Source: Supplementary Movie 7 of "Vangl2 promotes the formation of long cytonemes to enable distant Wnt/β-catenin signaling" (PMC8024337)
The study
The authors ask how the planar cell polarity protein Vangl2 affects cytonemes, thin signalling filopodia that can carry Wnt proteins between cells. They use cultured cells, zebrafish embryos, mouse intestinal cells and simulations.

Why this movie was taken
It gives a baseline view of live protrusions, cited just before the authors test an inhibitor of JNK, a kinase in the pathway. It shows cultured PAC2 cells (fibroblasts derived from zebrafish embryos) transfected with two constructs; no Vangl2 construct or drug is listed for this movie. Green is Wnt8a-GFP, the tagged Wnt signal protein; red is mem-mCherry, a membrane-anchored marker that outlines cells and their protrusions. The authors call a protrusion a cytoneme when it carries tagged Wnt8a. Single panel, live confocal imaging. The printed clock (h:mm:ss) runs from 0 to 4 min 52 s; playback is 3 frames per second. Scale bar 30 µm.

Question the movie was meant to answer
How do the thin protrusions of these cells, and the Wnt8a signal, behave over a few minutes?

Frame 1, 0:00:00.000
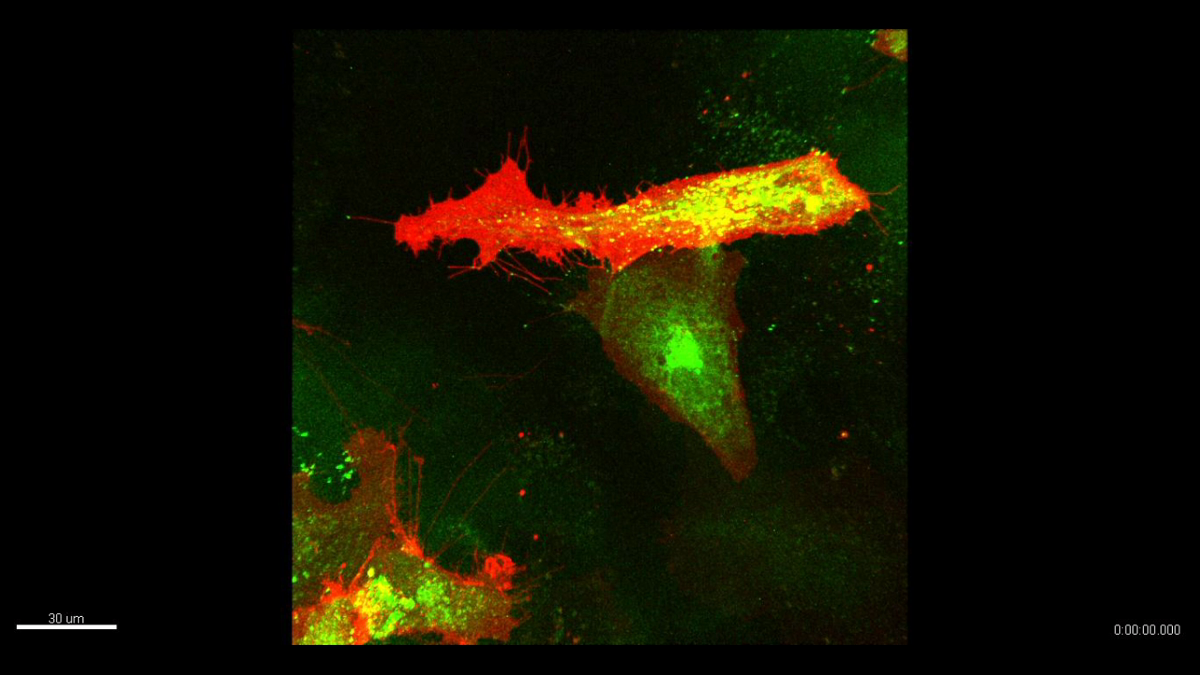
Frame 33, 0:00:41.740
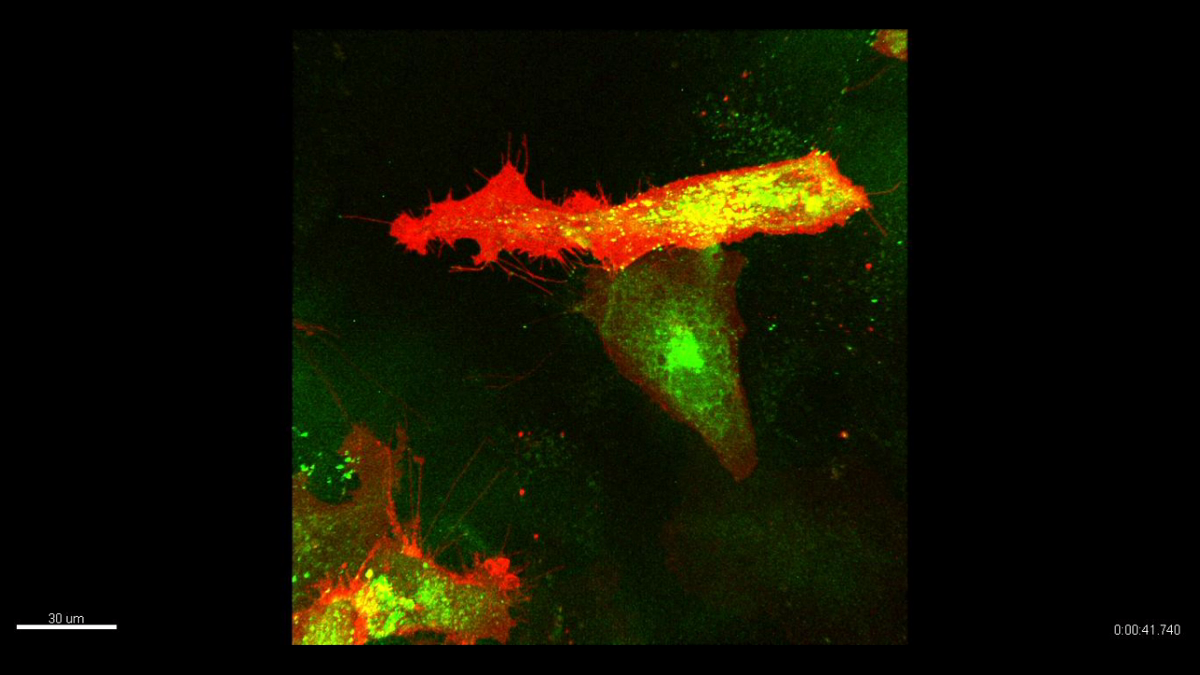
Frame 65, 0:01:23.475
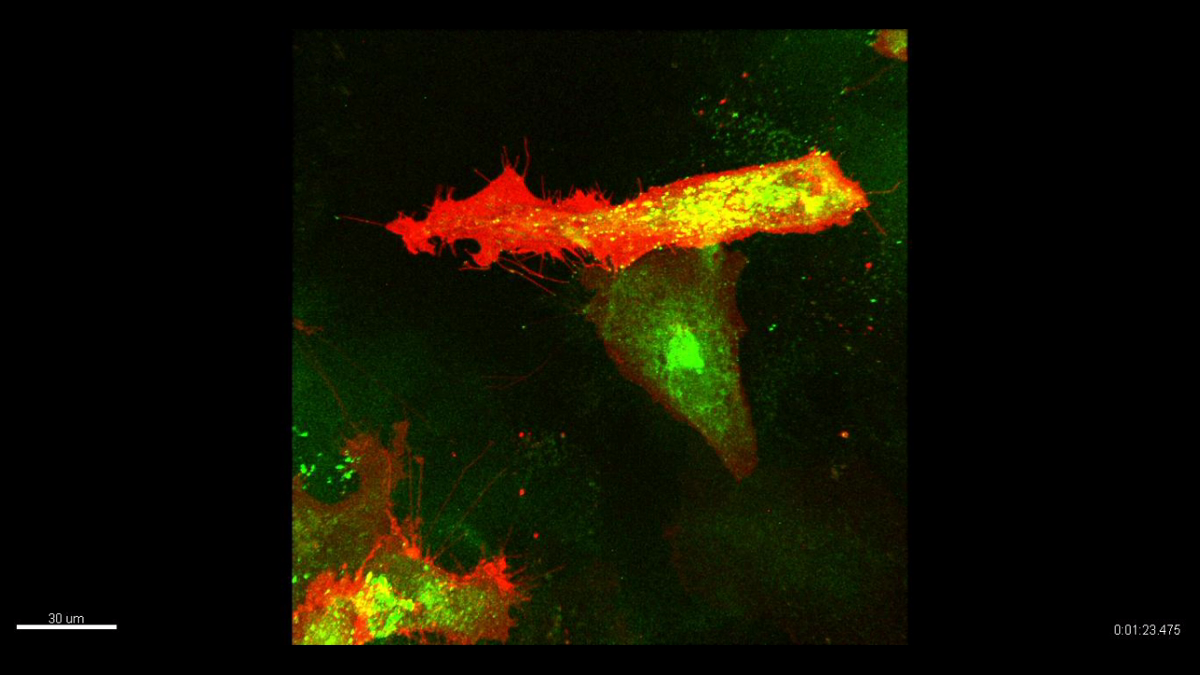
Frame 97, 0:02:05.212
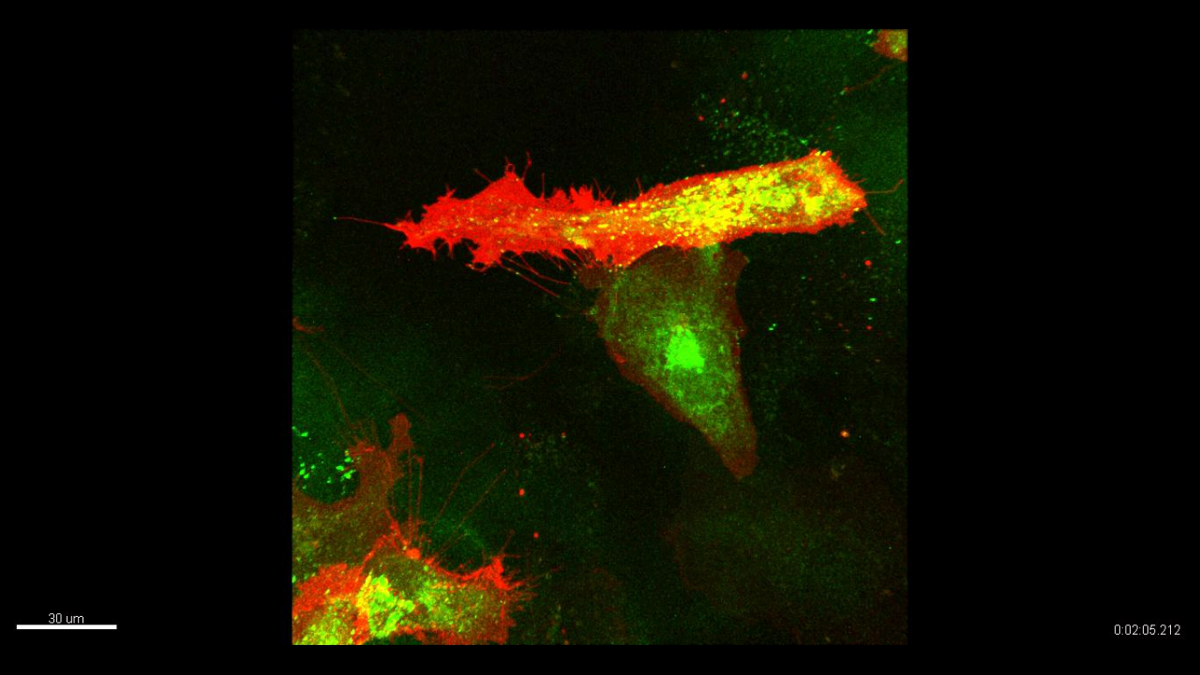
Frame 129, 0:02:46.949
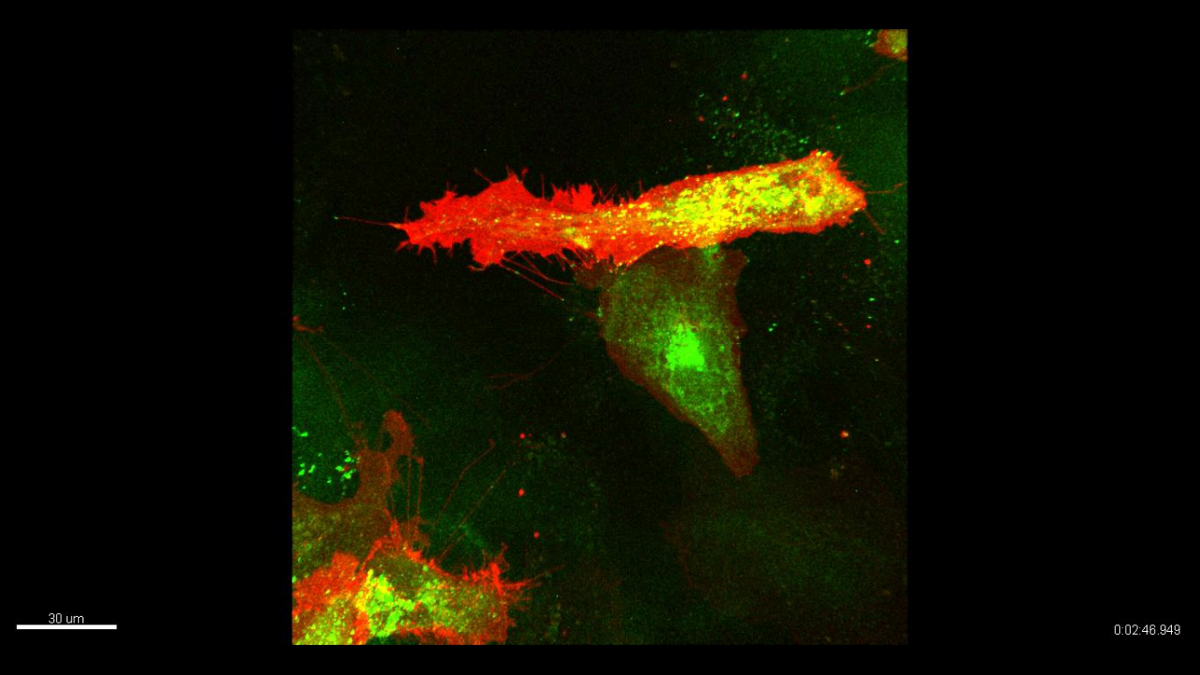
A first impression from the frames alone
A Wnt8a-bearing process loads, snaps back and then relaxes slowly with its cargo aboard. Seen: the distal Wnt8a spot stays fixed while the lobe behind it draws back about 2 µm by 0:42. At 1:55 the spot is a short streak starting at its old position and pointing toward the cell. At 2:05 it is about 11 µm closer. It then creeps inward about 4 µm and later about 2 µm over successive 42 s intervals, still bright. Inference: this fits an adhered tip holding a stretched process that loses its grip and recoils, with viscoelastic slowing or slow reeling-in afterwards. Steady motor transport would not predict the long stationary phase, sudden release and slowing. It raises the idea that adhesion failure, not only motors or actin disassembly, sets when Wnt cargo returns to its producer. An alternative is fast motor-driven retrograde transport, since about 1 µm/s is within motor range. This is one event.

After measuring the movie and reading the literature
Wnt-tipped cell process lets go and recoils
In one event, a thin cell process with a Wnt8a spot at its fixed tip lengthened as its cell drew back, then the tip jumped about 11 µm toward the cell in some ten to twenty seconds, crept inward for two minutes and stopped just outside the cell, still carrying dimmed Wnt8a.

This is one event in one process of one cell. No adhesion or actin marker, faster imaging or cutting was available, so adhesion and tension are untested.

The process belongs to the moderately labelled cell below the bright one. A membrane-labelled shaft runs from a pointed lobe to a Wnt8a spot in open space. The movie has 29 real images 10.4 s apart, finer than the first reader's stills.

For 1 min 44 s the spot hardly moved (0.7 µm, slightly outward) while the lobe withdrew over 5 µm, so the process lengthened by about 6 µm. At 1:55 two spots and a green streak appear distally; at 2:05 the tip lies 11 µm closer to the cell. The decisive test is the membrane channel: contrast along the old distal shaft dropped from 7.5 to 0.2 ± 0.7, and the old site was almost at background. The process itself shortened; the spot did not just travel along a standing shaft, the first reader's refuting case. One comparison filopodium retracted without any step above 0.7 µm.

The tip then slowed. A fast jump plus a slow phase of about 66 s fits far better than one exponential, and constant-velocity creep is rejected. About half that creep is the lobe still moving; relative to the lobe 3.6 µm remains, which may be passive or actin-driven.

Three results go against the strong reading. The lobe did not speed up at release. Label lay on a still-standing shaft at 1:55. And from about 4:00 the spot's green halved and it stood still outside the cell while the lobe withdrew, perhaps still linked by a thread. Return of Wnt to the producer was not seen, and the proposed rule goes beyond one event.

Best reading: failure of a tip anchorage, then recoil of the whole process. Fixed tip, lengthening and sudden shortening are seen; their cause is inferred.

The paper cites this movie only for cytonemes forming and retracting. Figs 1, 2 and 4 and Supplementary Figs 2-6 do not show the event, and the authors dropped retraction rates in review. The nearest opened paper has tip-anchored filopodia that lengthen under pull and then detach; adhesion-rupture bursts in axons and Wnt8a puncta on retracting filopodia are also known. I found no report of the combination in a limited search, with two older tip-adhesion papers unopened. No other movie can test it. I score it as a well-measured single case of known mechanics.

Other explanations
1. Retrograde motor transport along a shaft that stays (about 7%). For: 1 µm/s is motor-like; at 1:55 a second spot and streak lie on the shaft inward of the old site while the shaft is still there. Against: the distal membrane shaft is gone ten seconds later (7.5 to 0.2) with no tip remnant, so the shaft would have to vanish independently.
2. Active retraction after tip release, by actin disassembly or cortical pulling, without stored tension (about 20-25% for the jump; likely to contribute to the creep). Against for the jump: the process had just been lengthened and the jump is over 10 times any step of the one comparison tip. For: the lobe showed no response to the release.
3. Imaging: two spots at 1:55 from averaging or z-projection during motion (likely for that single image; acquisition mode not stated in the text read). It does not explain an 11 µm change that lasts. Drift and file repeats excluded.
4. Shaft breakage or focus change with an unrelated spot appearing (about 3%). Against: spot brightness was broadly kept (about 1150 to about 900) with membrane label, and a short shaft still joined it to the lobe.

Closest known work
Nearest opened: PMC6689027 (by keyword): filopodia attached at the tip to a laser-trapped bead grow under pulling and end by bead withdrawal, tip detachment or a membrane tether. Same: tip-anchored lengthening under pull, then detachment. Differs: myosin X-induced HeLa filopodia, no Wnt, free recoil not the topic of passages read. Left as new: a tagged-Wnt tip, load apparently from the cell's own retreat, and the tracked jump, creep and stop, in one event.
PMC3888416 (by keyword): Wnt8a-Venus puncta on zebrafish filopodia, two released as a filopodium retracts. Differs: cargo released; here it first moves with the tip, though the final stop outside the cell may be the same thing.
PMC7815929 (by keyword): cut axons retract with bursts attributed to rupture of adhesion clusters, modelled with an 80 s relaxation time. Differs: axons, injury, no signal cargo.
PMC6086664 (by keyword): Wnt8a/Ror2 cytoneme dynamics and tip pruning; no adhesion-failure recoil in passages read.
PMC6414652 (abstract opening only): adhesion failure triggers recoil of stretched matrix.
PMC9950420 (by keyword): migrasomes on retraction fibres detach as vesicles.
Only in the references of a check, not opened: Romero 2012 and Bornschlögl 2013, by title on retraction and tip adhesion or tethering; they may narrow the novelty further.

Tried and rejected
Rejected as causes: drift, repeated frames, bleaching; cargo left at the old site (residue about 1 grey level, under 2 SD of background); constant-velocity creep and single-exponential return.
Came out against or neutral: the lobe kept its pace of about 2 px per image at release; spot green halved at the end; the end spot may still be linked by a thread.
Failed measurements: shaft thickness before and after (trace ran into the lobe); lobe edge at thresholds 60 and 75; two free specks meant as fixed controls drifted; a shaft test meant to pick process tips passed 90 of 103 tracks and so is not specific.

